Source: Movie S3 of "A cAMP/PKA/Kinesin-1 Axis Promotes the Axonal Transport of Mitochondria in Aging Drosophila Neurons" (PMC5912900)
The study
The authors image axonal transport in sensory neurons through the translucent wing of living adult Drosophila, and test how cAMP/protein kinase A (PKA) signalling relates to mitochondrial transport in young and aged flies.

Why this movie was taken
To test the effect of active PKA in aged flies. Top: control without the PKA transgene. Bottom: hs-PKA*, carrying a constitutively active mouse PKA catalytic subunit under a heat-shock promoter. Both flies were 32 days old and had been heat-shocked for the preceding 4 days. GFP targeted to the mitochondrial matrix (mito::GFP, shown in grey) is driven by appl-Gal4, which marks mechanosensory and chemosensory neurons; bright objects are mitochondria in a bundle of axons. Spinning disk microscopy, one frame every 2 s, about 170 s in total. Each panel is 35 µm wide. Cell bodies lie to the left (retrograde direction), the thorax to the right (anterograde direction). The movie was denoised for display. The green line at the right edge is not explained.

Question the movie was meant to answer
Does expressing active PKA affect how mitochondria behave in axons of aged flies, including how many move and in which direction?

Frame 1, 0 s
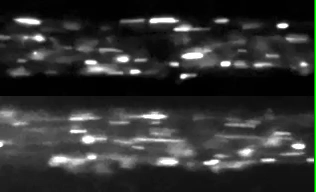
These are sensory axons in the wing of a living 32-day-old fly, bundled into a nerve that carries signals from cell bodies in the wing toward the thorax. Their mitochondria supply ATP and buffer calcium far from the soma. In other work, kinesin-1, coupled through Miro and Milton, carries mitochondria along microtubules toward axon terminals (here, thoraxward), while dynein returns them toward cell bodies; many stay docked for long periods. Axonal mitochondrial transport in the fly wing is known to decline with age. The experiment asks whether four days of inducing constitutively active PKA catalytic subunit changes which aged mitochondria move, and in which direction.

At the start, mito::GFP shows both bundles well stocked with mitochondria, so the aged axons have not been emptied of them. Most are short ovals or rods aligned with the axons, as expected of organelles confined in narrow processes. The hs-PKA* bundle also holds a thin profile about 5–6 µm long, which could be one elongated mitochondrion or several end to end; one bundle per genotype cannot tie this to PKA. Hazy signals are probably mitochondria in axons out of focus. A single frame cannot separate docked from moving mitochondria, so these positions serve as the baseline.

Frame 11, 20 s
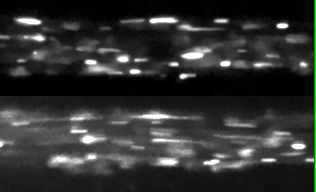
Most mitochondria in both aged bundles hold their positions over these 20 s, so they are probably docked, but each genotype also has moving ones. In the hs-PKA* bundle the long, thin profile advances thoraxward by about 2 µm, mostly between 6 and 16 s. Its two ends both shift and it stays thin, which favours one elongated mitochondrion, or a tightly linked chain, over separate organelles. Fainter mitochondria travel faster the same way: one near the bundle edge covers about 5–6 µm (roughly 0.3 µm/s) as it nears a bright stationary mitochondrion, and another comes in from the cell-body side. Kinesin-1 probably pulls all three. Beyond the bright mitochondrion, a faint thin one draws toward the cell bodies until it meets it, and another slides about 2 µm the same way over a docked rod, mostly in the first 8 s; both fit dynein, and overlap is not evidence of fusion.

In the control, a thin mitochondrion stays nearly still until about 8 s, then slides thoraxward by about 1.7 µm past a brighter neighbour. Aged control axons therefore retain some anterograde motility, and 20 s cannot yet establish a PKA effect.

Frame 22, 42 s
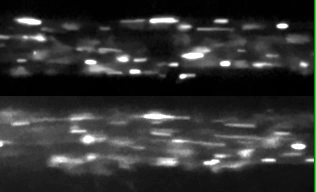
Both aged bundles still hold mostly docked mitochondria, but the hs-PKA* axons show more movers, in both directions. The long mitochondrion creeps thoraxward by a further 2 µm or so, its two ends advancing nearly together, so it is carried as a unit rather than stretched. At about 0.1 µm/s it is slow; brief pauses, drag on a long organelle or opposing motors could each explain this. A fainter mitochondrion from the cell-body side runs faster along the bundle, about 6 µm at nearly 0.3 µm/s, and another gains about 3 µm thoraxward by 36 s. Kinesin-driven transport therefore involves several mitochondria.

Near the bundle edge, the thin mitochondrion draws back about 1.4 µm toward the cell bodies, mostly after 28 s, until it largely overlaps the bright stationary one. Around 32–34 s, the mitochondrion lying over the docked rod emerges from it, shifts about 1 µm the same way, then pauses. Dynein probably drives both.

In the control, the thin mitochondrion slides clear of its bright neighbour by about 24–28 s, ruling out simple extension, then nearly stalls, and a faint one shifts briefly toward the cell bodies at 24–30 s before it is lost. More movers in one hs-PKA* bundle fits a PKA effect but cannot establish it.

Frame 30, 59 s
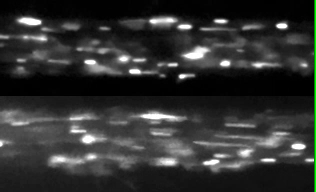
The hs-PKA* axons now show clear transport in both directions. The small, faint mitochondrion that had paused beside the docked rod sets off toward the cell bodies again from about 47 s, covering roughly 4–5 µm by 59 s and reaching the tapered end of the bright stationary mitochondrion near the bundle edge at about 57 s. At about 0.4 µm/s, it is the fastest mover so far and probably a dynein cargo. The overlap with its neighbour does not show fusion.

The long mitochondrion keeps heading thoraxward, advancing about 2.5 µm. It moves slightly faster than before (about 0.15 µm/s), with both ends still travelling together, so kinesin-driven movement has been sustained for most of a minute. Behind it, the fainter mitochondrion gains on it, covering about 5.5 µm at roughly 0.3 µm/s, so thoraxward cargoes in this bundle differ in speed. From about 55 s, another faint one enters from the cell-body side.

In the control, the thin mitochondrion that had stalled creeps only about 0.4 µm thoraxward, while most others stay docked; several sharpen or blur in place, probably from a small focus shift rather than transport. The contrast still fits greater motility with active PKA, but rests on one bundle per genotype.

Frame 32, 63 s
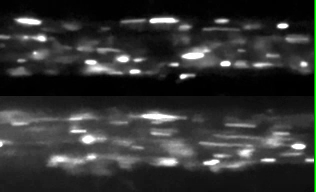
Mitochondria in the hs-PKA* axons keep moving both ways over these few seconds. The small retrograde one slides on beneath the tapered end of its bright neighbour, about 1 µm further toward the cell bodies (roughly 0.3 µm/s), so it is passing the docked mitochondrion rather than stopping where the two met. The long mitochondrion moves by a short run and then a pause: it advances about 0.6 µm thoraxward between 59 and 61 s, then almost stops by 63 s. Its slow average of 0.1–0.15 µm/s therefore probably combines faster kinesin-driven steps with brief stalls, though one step cannot separate motor detachment from drag or opposing dynein. Ahead of it, another mitochondrion runs about 1.5 µm thoraxward toward a hazy cluster.

In the control, several mitochondria fade while others sharpen, nearly all in place and at the same time. This is a change of focal plane through the bundle, not departure or arrival. The thin control mitochondrion creeps at most 0.2–0.3 µm thoraxward, so sustained transport remains sparse there.

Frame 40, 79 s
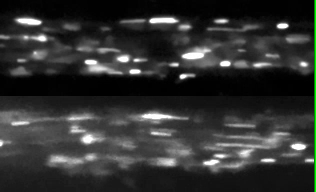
The hs-PKA* axons carry several mitochondria thoraxward at once, and one still moving toward the cell bodies. The long mitochondrion advances about 1.9 µm in bursts: most of the gain comes at 65–69 s and 73–77 s, with near-stalls at 69–73 s and after 77 s. This run-and-pause pattern supports intermittent kinesin-driven motion over one continuous slow glide. Behind it, the fainter thin mitochondrion that has crossed from the cell-body side passes through a hazy cluster and clears it from about 69 s, covering about 4 µm (0.26 µm/s) and nearly catching up. Nearer the bundle edge, the newly entered faint one covers about 5 µm.

The small retrograde mitochondrion pauses under the middle of the bright stationary one at about 67–75 s, where it makes a strong bulge. It then leaves on the cell-body side, shifting about 1.7 µm by 79 s. A pause followed by a run in the same direction suggests temporary docking or motor disengagement rather than arrest. A short rod also shifts about 0.8 µm toward the cell bodies between 65 and 69 s.

The control's thin mitochondrion creeps about 0.5 µm thoraxward while most neighbours stay docked, so the contrast between these two bundles continues to grow.

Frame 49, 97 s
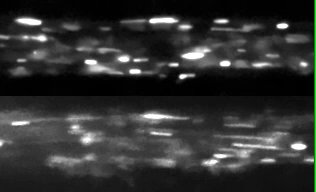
A mitochondrion in the hs-PKA* axons probably turns round. The small retrograde one clears the bright stationary mitochondrion on its cell-body side and moves about 1 µm by 81 s. It holds there until about 93 s, then shifts nearly 1 µm back thoraxward. In this nerve individual mitochondria hardly ever switch direction (PMC4732301), so a change in which motor dominates would be notable; the blur around it leaves some doubt about identity.

Thoraxward transport continues elsewhere. The long mitochondrion advances about 1.9 µm, mostly in short runs at 79–81 s and 89–93 s, and creeps between them, so kinesin-1 is probably still pulling it intermittently. The fainter one behind it slows and advances only about 1.3–1.5 µm, in steps at 79–81 s and after 93 s. The two share the first step but not the later ones, so their motors probably engage largely independently. Near the bundle edge, the faint mitochondrion from the cell-body side covers nearly 6 µm (about 0.3 µm/s) and closes on the turning one by 97 s. Several neighbours blur or fade in place, probably through focal drift.

The control's thin mitochondrion creeps only about 0.5 µm thoraxward among docked neighbours. Greater motility with active PKA remains consistent, though still based on one bundle per genotype.

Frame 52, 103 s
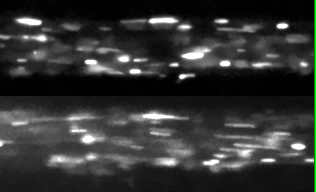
The moving mitochondria in the hs-PKA* axons are mostly paused in this interval. The long mitochondrion gains at most about 0.2 µm thoraxward, and the other thin mitochondria near it shift about 0.5 µm or less. This fits the run-and-pause behaviour seen earlier, probably from motors disengaging briefly or being opposed, although 6 s is too short to call it an end to transport. Between 99 and 101 s, a rod and a faint thin mitochondrion sharpen while several neighbours dim, all in place. The near-simultaneous change points to a focus shift, so these are not newly arrived cargoes.

The control now has the clearer movers, in both directions. The thin mitochondrion's trailing end advances about 0.6 µm thoraxward, at roughly 0.1 µm/s, faster than its recent creep, while its leading part merges with a hazy neighbour. A small, faint mitochondrion also starts toward the cell bodies from beside a docked one, stretching away from it and shifting about 1 µm, probably by dynein. Aged control axons can therefore still move a mitochondrion at rates close to the long hs-PKA* cargo's average; the difference so far is mainly in how many move and how far.

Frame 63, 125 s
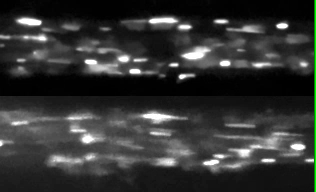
Aged control axons can still run cargo toward the cell bodies, as well as thoraxward. The small, faint mitochondrion there travels nearly 5 µm retrograde, passing beside a bright docked one. It covers about 2.2 µm by 111 s (roughly 0.3 µm/s, briefly faster), then slows to short steps and reaches a hazy cluster by 125 s. Dynein probably drives it, so retrograde motility plainly persists without active PKA. The control's thin mitochondrion also advances about 1 µm thoraxward.

In the hs-PKA* axons, thoraxward movement resumes after the pause. The long mitochondrion's trailing end gains about 1.6 µm, mostly after 117 s, while its front stays at a hazy cluster, so it looks shorter; the front is probably overlapped or tilting out of focus. The fainter one behind gains about 1 µm. Ahead, another thin mitochondrion that has been passing through the cluster emerges on its thoraxward side, having moved nearly 3 µm. Near the bundle edge, the small mitochondrion that probably reversed passes back beneath the bright stationary one, shifting about 2.4 µm thoraxward at roughly 0.1 µm/s, much slower than it came. The remaining contrast is therefore mainly in the number of thoraxward movers.

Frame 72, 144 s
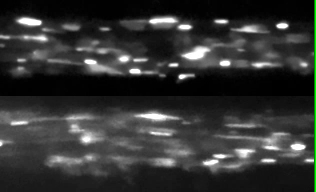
A small mitochondrion in the hs-PKA* axons leaves its overlap with the bright stationary one near the bundle edge and heads thoraxward. Its bulge beneath that neighbour slides out to the tapered end by 132 s, then clears it by 142 s. The bulge can be followed back beneath the neighbour, so this is probably the small mitochondrion that earlier passed toward the cell bodies and turned. A second faint mitochondrion had closed on it from the cell-body side, so the identity is not certain. Its separation argues against fusion.

Neighbouring cargoes move the opposite way: a thin profile overlapping the bright mitochondrion shifts about 0.9 µm toward the cell bodies by 134 s, and another mitochondrion arrives from the thorax side at 132–138 s, runs about 2.5 µm, and stops against the end of a docked rod. The long mitochondrion's trailing end advances about 1.5 µm, though overlap or focus hides its front.

In the control, the thin mitochondrion creeps about 0.5 µm thoraxward. The small retrograde one travels about 3.5 µm through its hazy cluster and emerges on the cell-body side by about 140 s, so dynein-type transport is sustained there too. Most others stay docked.

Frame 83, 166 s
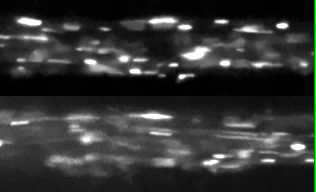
The hs-PKA* axons are busy in both directions. The small mitochondrion that had cleared the bright stationary one travels roughly 3.5 µm thoraxward by 158 s (about 0.25 µm/s), then overlaps the next rod. From about 158 s, a thin profile advances its leading end by about 4 µm alongside a docked elongated mitochondrion, with a smaller one moving ahead of it. The visible end of the long mitochondrion slides beyond the hazy cluster and passes under a bright docked one by about 156–158 s, and the fainter mitochondrion that followed it separates from its bright neighbour by 166 s. Kinesin-1 probably drives these.

Retrograde transport includes the fastest run so far: a diffuse mitochondrion leaves from beneath the bright stationary one at about 154 s and covers 6–7 µm toward the cell bodies by 166 s (about 0.6 µm/s). The mitochondrion that had stopped at the docked rod also moves on that way, over the rod, at 152–156 s. Dynein probably drives both.

In the control, the thin mitochondrion creeps about 0.4 µm thoraxward, while the small retrograde one moves about 4.5 µm further (0.2 µm/s), passing over a docked rod and out beyond it; most others stay docked. More movers with active PKA fits easier motor engagement, but two bundles cannot establish it.

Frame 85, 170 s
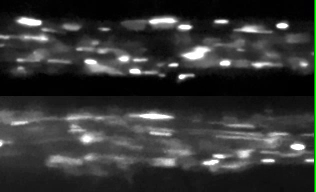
Little confirmed transport occurs in these last 4 s. In the hs-PKA* axons, a small thin profile just thoraxward of the hazy cluster near the bundle edge is probably the fast retrograde mitochondrion, which has stopped there and may have slipped back by about 1 µm. Several neighbours sharpen or fade in place at the same moment, so focal drift could add to the apparent shift. The elongated mitochondrion beside the thin profiles holds its place, as it has since the start, so it is docked rather than paused.

In the control, almost every mitochondrion remains docked, and the small retrograde one adds less than 0.5 µm.

Over the whole recording, the aged hs-PKA* axons moved more mitochondria, in both directions but especially thoraxward, while the control kept one slow thoraxward mover and one persistent retrograde one. In this nerve, ageing itself lowers the number of moving mitochondria more than their speed (PMC4732301), so PKA may likewise act on how often motors engage. Several hs-PKA* movers entered from outside the field, however, so the movie does not show docked mitochondria being freed, cannot identify PKA's target, and cannot establish the effect without counts from many wings.

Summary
Sensory axons in the living wing keep most mitochondria docked while motors carry a minority. In other work on this nerve, kinesin-1 and dynein drive opposite directions but each needs the other, and ageing lowers the number of moving mitochondria more than their speed (PMC4732301). In both 32-day-old bundles, mito::GFP shows many mitochondria holding position for 170 s.

The hs-PKA* axons moved more of them: at least seven thoraxward and four toward the cell bodies, counting faint ones. A thin mitochondrion 5–6 µm long travelled about 17 µm thoraxward by 156 s (0.1 µm/s), in short runs and pauses. Fainter ones from the cell-body side ran at about 0.3 µm/s; one crossed roughly 20 µm by 79 s. A small one moved about 9 µm toward the cell bodies by 81 s, then probably reversed and left thoraxward at 125–158 s. The fastest run, about 0.6 µm/s retrograde, came at 154–166 s.

In the control, one thin mitochondrion crept about 7 µm thoraxward over the movie, and a small one moved about 14 µm retrograde from 97 s to the end. Focal drift, clearest at 51–61 s in the control and near 100 s in hs-PKA*, changed brightness without transport.

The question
Partly. The aged hs-PKA* bundle has more moving mitochondria than the control, in both directions but mainly thoraxward. Examples are the long mitochondrion (0, 59 and 97 s), the faint one following it (20–79 s), further thoraxward movers at 144–166 s, and retrograde runs at 47–59 s and 154–166 s. The control stays mostly docked, yet keeps slow thoraxward movement and one long retrograde journey (97–170 s), so PKA* is not required for motility. One bundle per genotype, hazier signal in hs-PKA*, overlap and focal drift prevent a firm conclusion, and there is no young-fly comparison to show restoration.

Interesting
1. Active PKA may mainly raise the chance that a mitochondrion moves. Speeds overlap: most hs-PKA* runs were 0.1–0.4 µm/s and the control's retrograde one averaged 0.2 and peaked near 0.4 µm/s, but one hs-PKA* run reached 0.6 µm/s, so an effect on speed is not excluded. Confidence is low. Blind tracking of run frequency, speed and pauses across many wings, with neuron-restricted PKA*, would test this and whether the effect arises within neurons.

2. A small hs-PKA* mitochondrion passed a bright docked one toward the cell bodies, held still at about 81–93 s, and then appeared to come back past it. Individual mitochondria hardly ever switch direction in this nerve (PMC4732301), so this would be an unusual motor switch. A second faint mitochondrion reached the same place near 97 s, so identity is probable, not certain. Photoactivating single mitochondria would settle it.

3. The control's thin mitochondrion crept at about 0.04 µm/s on average, roughly fivefold slower than the small retrograde one. Weak motor engagement, tethering or drag could explain this. The creep is clear, its cause a guess. Faster imaging would resolve hidden pauses, and partly reducing kinesin-1 would test motor engagement.

